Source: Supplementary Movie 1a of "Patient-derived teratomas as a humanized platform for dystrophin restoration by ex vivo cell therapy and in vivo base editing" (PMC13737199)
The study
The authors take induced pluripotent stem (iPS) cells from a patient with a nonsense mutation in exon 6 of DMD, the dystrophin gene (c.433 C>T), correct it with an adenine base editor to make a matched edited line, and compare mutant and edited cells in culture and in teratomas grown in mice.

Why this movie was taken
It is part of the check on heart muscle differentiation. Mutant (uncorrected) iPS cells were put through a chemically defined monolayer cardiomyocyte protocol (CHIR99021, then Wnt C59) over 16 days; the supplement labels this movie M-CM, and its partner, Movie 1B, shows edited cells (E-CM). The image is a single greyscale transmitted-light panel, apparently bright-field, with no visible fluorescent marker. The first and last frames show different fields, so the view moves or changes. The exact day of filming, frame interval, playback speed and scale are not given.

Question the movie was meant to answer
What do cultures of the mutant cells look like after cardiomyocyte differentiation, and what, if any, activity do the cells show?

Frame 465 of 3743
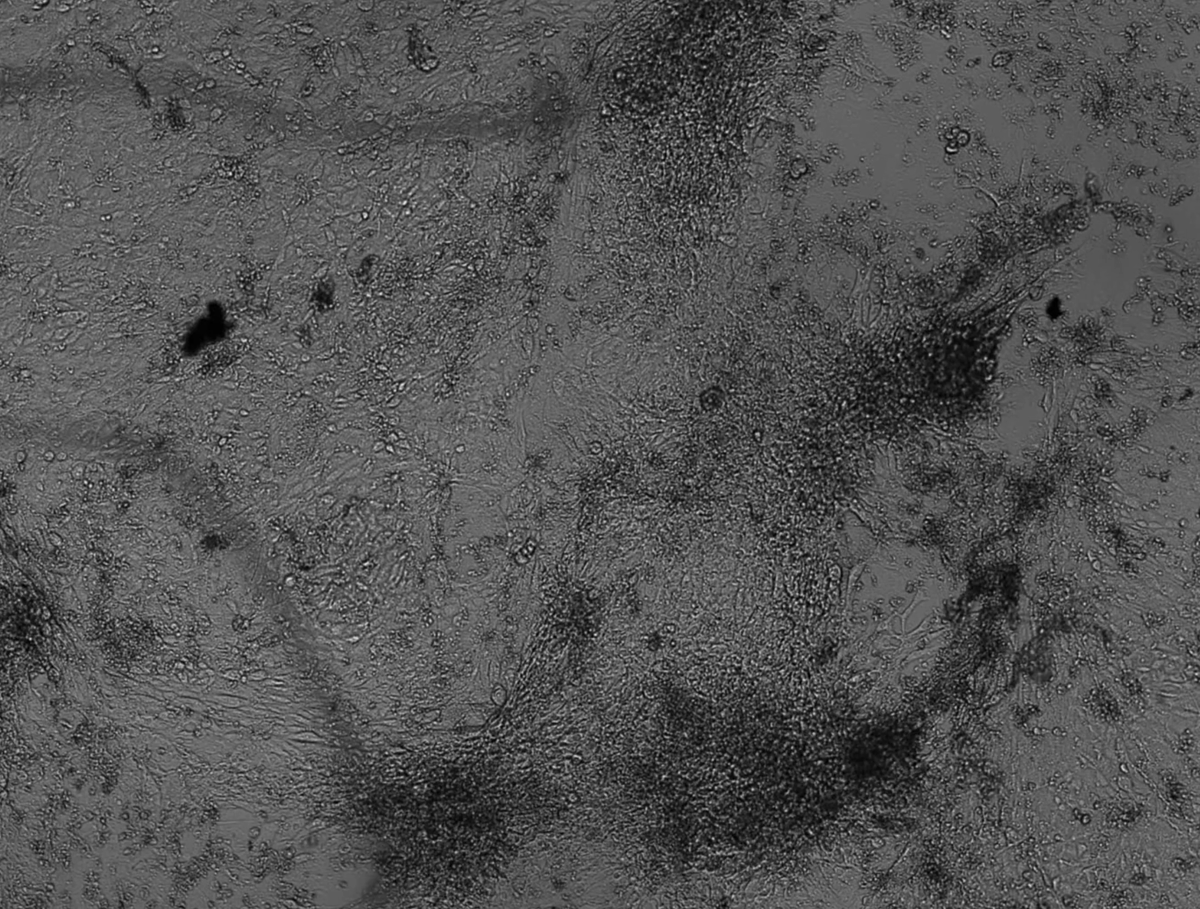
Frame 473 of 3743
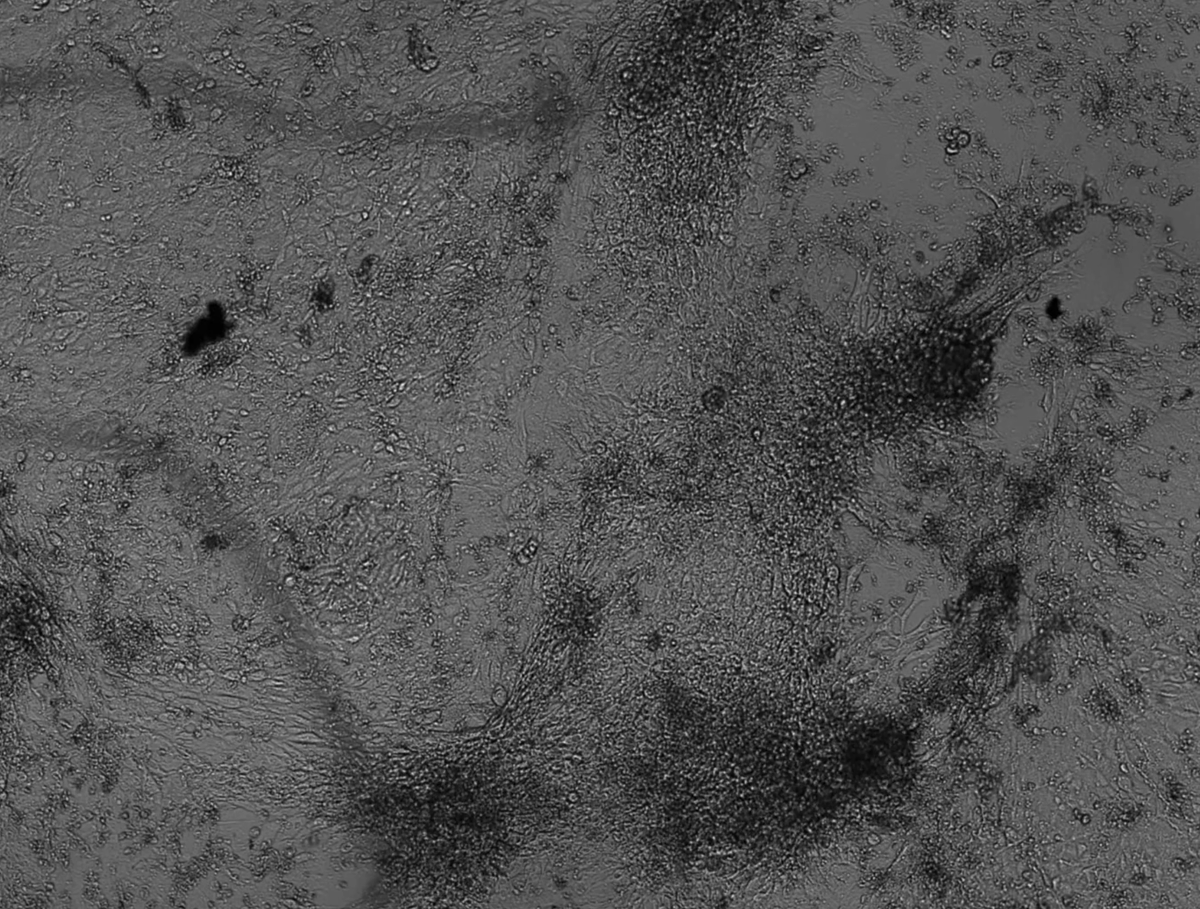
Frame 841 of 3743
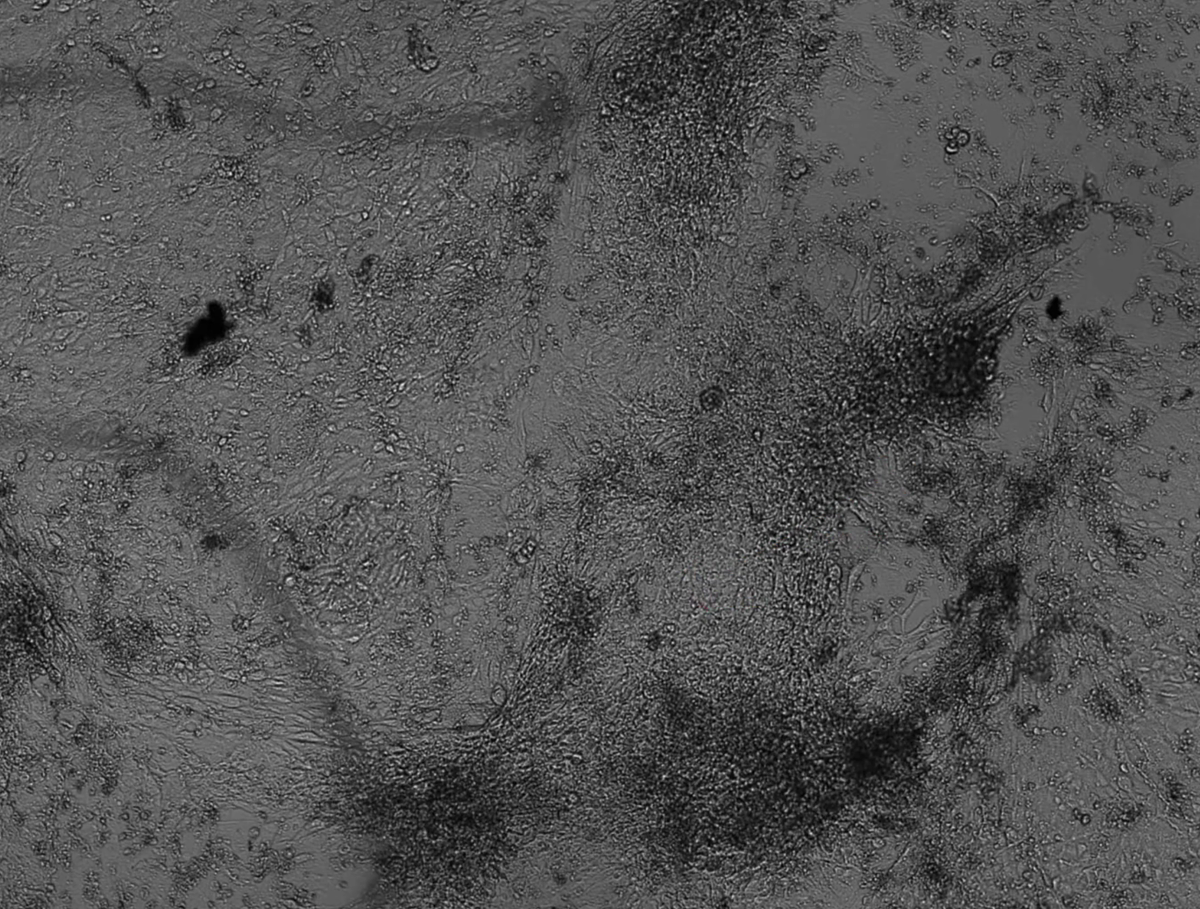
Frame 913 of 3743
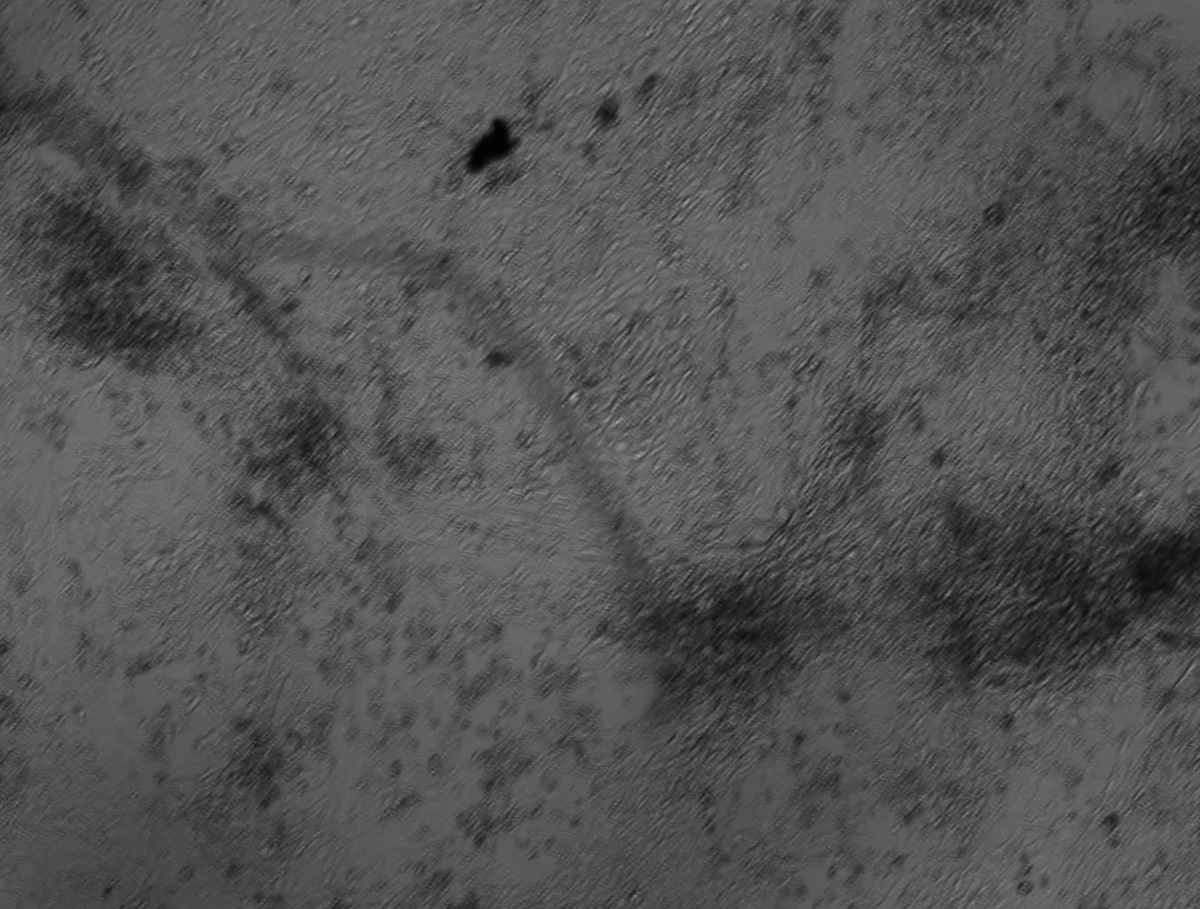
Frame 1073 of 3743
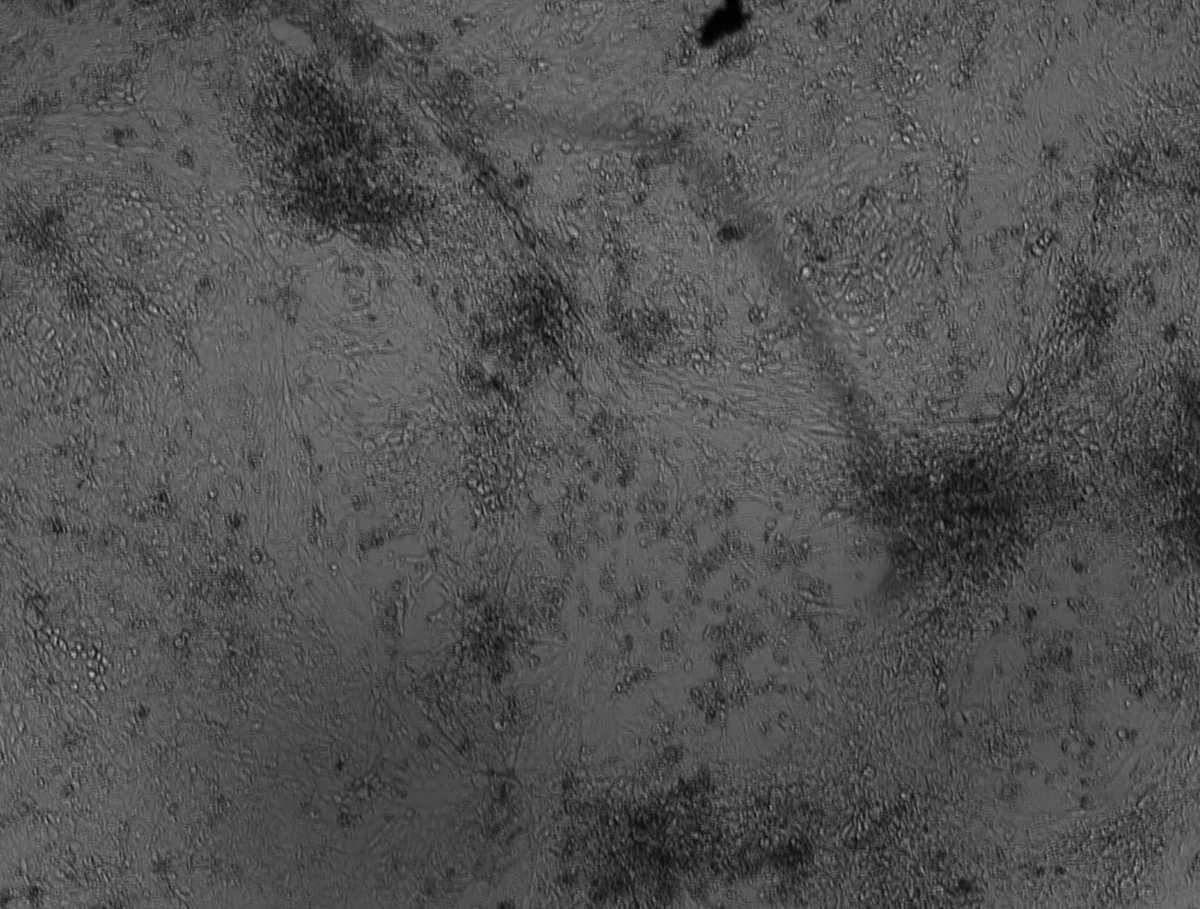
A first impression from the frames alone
The same small node leads the beat in two separately filmed fields, which points to one pacemaker area at or just beyond it. The notes record an early-moving clump at the edge of the first field (beat near 470) and an early-moving node in the lower network (1443, 1716, 2003), but treat them as separate. Following landmarks through the field shift, using the clump at the end of the blurred band, shows they are probably the same structure. In the third field the packed patch and column lead, and that is the side facing this node. Three views therefore agree on where excitation enters. The larger dense clump beside the node was filmed only during a pause, so it could be the true source. Origin is inferred from movement alone; neither voltage nor calcium was imaged.

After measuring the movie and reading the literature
One small node leads the culture's heartbeat
In one dish of beating stem-cell-derived heart muscle, the same small clump, or something just out of view beside it, moved ahead of the rest in all seven beats measured in two neighbouring fields (sharply in five, weakly in two), and the movie labelled "edited" shows the same dish as the one labelled "mutant".

Three tests the pacemaker claim needs could not be run: voltage or calcium imaging, ablation of the node, and a beat with the dense neighbouring clump in view. What follows is about movement, in one dish.

The first reader's observation holds. The clump at the left edge of the first field and the node at the top of the second are one structure: the fields differ by a pure shift, correlation 0.98-0.99. In all seven measured beats this node had moved further towards its peak than the rest when the beat was first sampled. In five of seven the lead is sharp, matched by under 2% of tissue positions; in beats 113 and 1989, first sampled late, it is weak, at 5.7% and 10.6%. At frame 750 the node moves alone. Removing border blocks leaves the earliest tissue beside the node in six of seven beats; in 1989 it lies at (-44,478).

The interpretation is only partly supported. A joint fit puts the source at (40,330), near the node, but explains only a third of the variance. Fields 1 and 2 alone hardly separate the node from the dense clump (0.332 against 0.316), beat 113 fits no radial source, and the third field's two beats fit a nearer source better than the node. So field 3 agrees in direction but does not independently confirm the origin. The clump, hidden in all seven beats and filmed only at rest, remains a serious rival. Motion order can also differ from electrical order (PMC7511828).

Movie 1b gives no replication. It is labelled edited cells, yet opens on the field where 1a, labelled mutant, ends: same debris and strands, correlation 0.99, shifted by (-39,+20) half-size pixels, and the two join into one mosaic. At least one label or clip choice is probably wrong; which, I cannot tell, and this does not bear on the blots. Beats come about every 122 output frames in 1b and mostly 273-392 in 1a, with similar source-frame spacing. If playback speed is equal, that is variation within one dish and must not be read as an effect of editing.

The paper text and supplement report contraction only; Fig. 2a could not be opened. Focal activation of cardiomyocyte cultures is known (PMC4452796). What remains new is one ordinary example. Filming node and clump together with calcium imaging would decide between them.

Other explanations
1. Dense neighbouring clump is the true source, the node its first visible follower (about 35%). For: lies in the sector hidden in all seven beats, joined to the node by a dark strand; fits fields 1+2 almost as well. Against: slightly worse joint fit. Filmed only at rest.
2. Node leads mechanically, not electrically (about 10%). For: contraction order need not follow excitation order in hiPSC-CM sheets (PMC7511828). Against: graded lag in the second field (rho -0.50 to -0.69 in three of four beats; 1149 -0.05).
3. More than one site, or a source elsewhere (about 10%). For: field 3's two beats fit a nearer source; beat 113 fits no radial source; 1b beats faster. Against: none of the seven beats is clearly led from elsewhere, though 1989's earliest 5% lies at (-44,478).
4. Drift, tugging or edge artefact (<3%). Against: at 750 the rest is still; the lead survives border removal in six of seven beats.
5. Wrong registration (<1%). Against: NCC 0.98-0.99.

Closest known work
Nearest, PMC7511828 (opened at passages): human iPSC-CM sheets, spontaneous excitation spreading from one region, with contraction starting at several sites. Same: spontaneous, motion-mapped sheet with a regional origin. Differs: field potentials recorded; warns against reading origin from motion.
PMC4452796 (opened at passages): neonatal rat monolayers, stability of focal activation sites. Same: site of activation followed over time. Differs: species, uniform monolayer, substrate comparison.
Not opened, abstract in search only: PMC4490343 (bright-field optical flow), PMC8178324 (cluster synchrony), PMC6378185 (DMD iPSC-CM electrophysiology).
Left as new: only this instance, a small node leading a clumped, strand-linked network in one dish.

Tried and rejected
Raw frame differences: too coarse for beats first sampled late. Movie 1b as a genotype control: same dish, rejected. Field 3 as independent proof of the node: rejected, fits a nearer source. Distance correlation as proof in field 1: rejected, weak. The bootstrap that prefers node to clump (99.8%): not relied on, since the preference comes from field 3 and the model explains a third of the variance. 1b beat 577 and 1309: set aside, decoding band in the picture. Real-unit speed: not calculated, playback rate unknown.

